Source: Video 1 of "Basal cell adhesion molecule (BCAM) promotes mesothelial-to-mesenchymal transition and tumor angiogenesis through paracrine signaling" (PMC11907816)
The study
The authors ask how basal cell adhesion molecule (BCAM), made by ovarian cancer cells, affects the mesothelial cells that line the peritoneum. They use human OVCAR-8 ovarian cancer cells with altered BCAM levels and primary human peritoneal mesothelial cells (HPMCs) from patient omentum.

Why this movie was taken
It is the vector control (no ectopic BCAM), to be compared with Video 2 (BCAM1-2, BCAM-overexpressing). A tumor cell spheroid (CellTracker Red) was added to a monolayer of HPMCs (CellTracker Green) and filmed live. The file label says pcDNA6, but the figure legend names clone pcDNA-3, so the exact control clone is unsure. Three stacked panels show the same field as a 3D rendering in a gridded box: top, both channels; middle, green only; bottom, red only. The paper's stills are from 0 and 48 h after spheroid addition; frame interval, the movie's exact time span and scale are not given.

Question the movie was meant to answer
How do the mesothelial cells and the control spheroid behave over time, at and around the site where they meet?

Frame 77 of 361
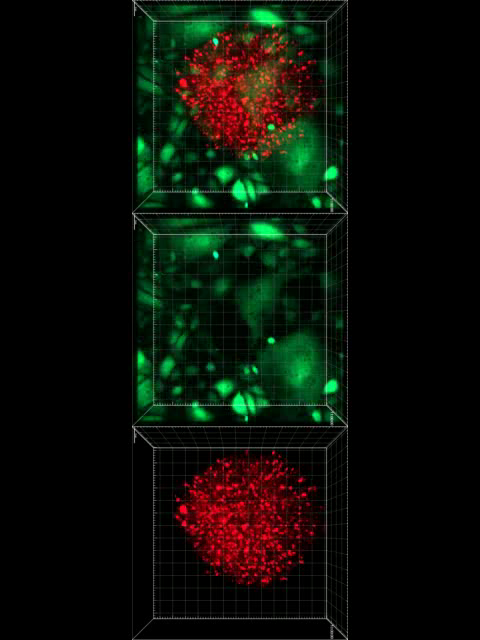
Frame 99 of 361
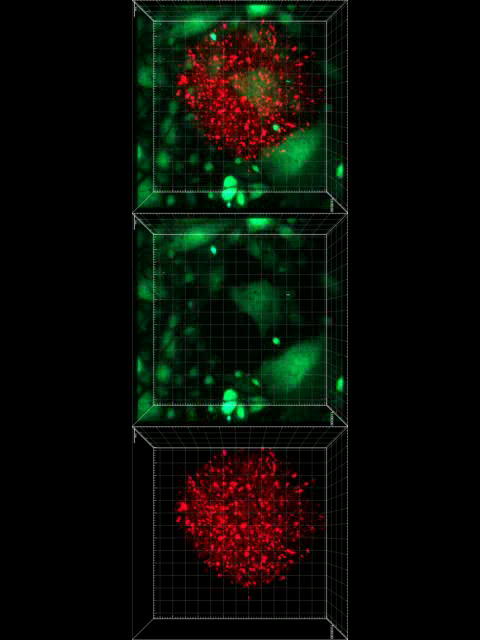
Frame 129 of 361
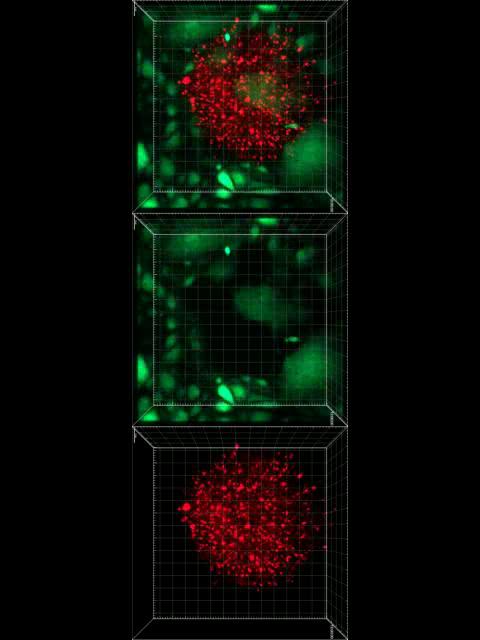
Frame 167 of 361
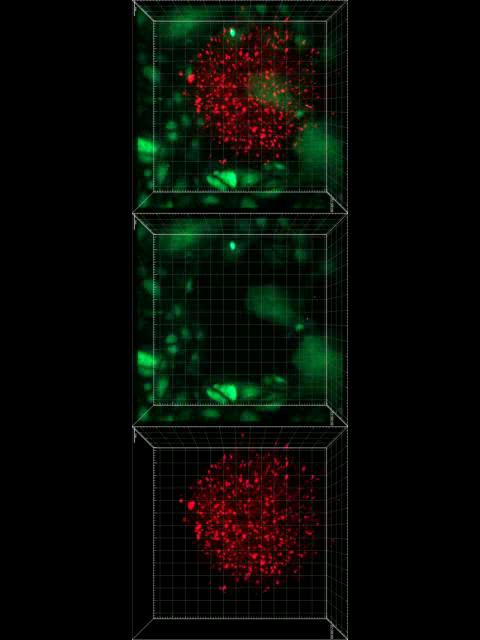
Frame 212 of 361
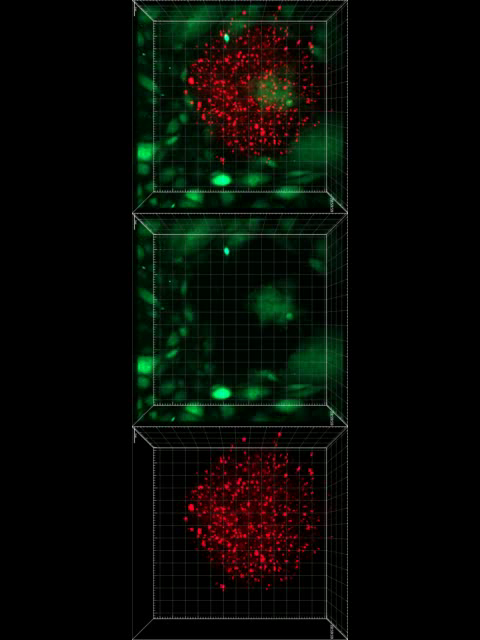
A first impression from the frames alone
The weakly labelled zone extends past the tumor edge, stops deepening at about 18 h, and is filled by neither population. Frames show low HPMC signal under the spheroid and also in a strip outside its margin. Meanwhile the tumor outline stays put or recedes, and HPMCs returning on the lower flank stall near the edge. In other clearance assays the opening usually tracks tumor spreading, and mesothelial layers can close wounds. A gap wider than the tumor contact, stable for about 30 h, would fit sheet retraction, a diffusible repellent cue or altered matrix better than direct pushing. HPMCs too thin or dim to see could look the same.

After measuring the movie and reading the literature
Control tumor thins lining beneath and just outside
In the one control movie, the lining cells' signal largely disappears under the tumor ball and is thinned, but not lost, in a narrow rim outside it, whereas in the one BCAM-rich movie the clearing keeps growing well beyond the ball.

What cannot be tested comes first: there is one control spheroid, one BCAM1-2 spheroid, no tumor-free field and no actin, nuclear or matrix stain. Neither the cause of the thinned zone nor whether it is bare can be settled here.

The dark zone under the control tumor is real. Footprint green relative to the far field falls from 0.47 to 0.17 by about 17 h and then changes little, while tumor area is nearly constant. Clearing does not simply end at 18 h: the cleared share goes on to 0.69 at 32 h and returns to 0.51 at 48 h.

The strip outside the edge is partly there. On 4 of 4 sides green 5-10 px outside the outline drops to 0.52-0.68 of far field at 32-35 h, and recovers to 0.76-1.07 at 15-20 px. That is a thinned rim, roughly a sixth to a quarter of the radius wide, not a gap. The truly empty part averages 2-5 px and almost vanishes at 48 h; a looser cut gives up to 12 px. It is sensitive to the perspective view: enlarging the outline by 10% more than halves it. Bottom-edge occupancy falls to 28% and returns to 58%, against 'filled by neither'. On the right side, near the dim border, there is no recovery.

Some of the strip lay under earlier tumor outlines, but shared field drift inflates this, so I give it little weight.

Video 2 serves as a detection control. There the same measurement finds green at floor level 0-15 px outside the flank by about 41 h, with clearing seen to grow through 48 h. A bare wide gap in the control would have been found.

I judge clearance mainly under the tumor plus a thinned rim most likely (about 60%), with projection as a likely contributor. Weak outward retraction in the control stays possible (about 20%). For BCAM-rich spheroids the paper already proposes repulsion, and retraction around spheroids of constant size is known.

One side note. The paper says movement away from control spheroids is less pronounced or nearly absent. By the 30th percentile the control footprint dims as much as the BCAM1-2 footprint (0.14 and 0.13 at about 33 h), but by the mean it does not (0.33 and 0.20), since bright cells remain under the control. Fig. 3D shows the same dark footprint and retained cell. This is one pair of movies, so the interest is low.

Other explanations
1. Sheet retraction or a diffusible cue in the control (about 20%): for, 4-sided rim dimming; against, rim stays narrow, is not emptied and partly recovers on 3 of 4 sides. Mechanism untested. It fits the one BCAM1-2 movie better. 
2. Perspective offset between tumor and monolayer (about 40% as a contributor, not exclusive): far box face about 0.8 of the near face. Enlarging the outline about the view centre by 5, 10 or 20% cuts the mean empty strip at 20-36 h from 3.3 to 2.3, 1.5 or 0.5 px. True depths unknown. 
3. Ground vacated by the tumor: at the 0.35 cut 62-100% of the flank strip from 26 h lay under an earlier outline, but 43-71% at 18-24 h, and 42-83% at the 0.5 cut. Against: from 18 to 48 h tumor and far-field cells both moved right by about 6 px, so field drift inflates this. 
4. Fading or thin dim cells (about 15% as main cause): far field drops 65 to about 38. Cannot explain the local relative fall but prevents calling any area bare. 
5. Shading or focus: green is bright under the tumor at 0 h and one cell remains visible at 48 h, which argues against it. 
6. Altered matrix: no evidence.

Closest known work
Nearest: PMC8337086 (opened at passages): ovarian cancer spheroids on LP-9 cells; spheroid size about constant, cleared area grows about linearly, described as mesothelial retraction; cancer cells fill the space. Same: clearing without spheroid growth. Differs: here the control's clearing slows and only a thin rim lies outside. 
PMC9842900 (opened): same group; BCAM-OE induces gaps in contrast to controls; ratio of cleared area at 48 h to spheroid area at 0 h. Endpoint only. 
PMC12110144 (opened): OVCAR8 and other spheroids clear LP9; larger spheroids have smaller clearance ratios at 24 h. 
PMC11907816 (source, opened). 
Left as new: only the time course and the half-depth rim of one control spheroid.

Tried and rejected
My earlier wording that the control edge is locked to the outline was narrowed after four-sided profiles. My earlier vacated-ground argument was weakened by the drift test. Whole-frame phase correlation and speck tracking were unreliable; block matching mixes cell movement with field drift. First gap totals joined the dim right border. Video 2 outlines from 33 h in a check were faulty and were redone with a guard. Part of a check's Video 2 output was cut off. Searches: checks.

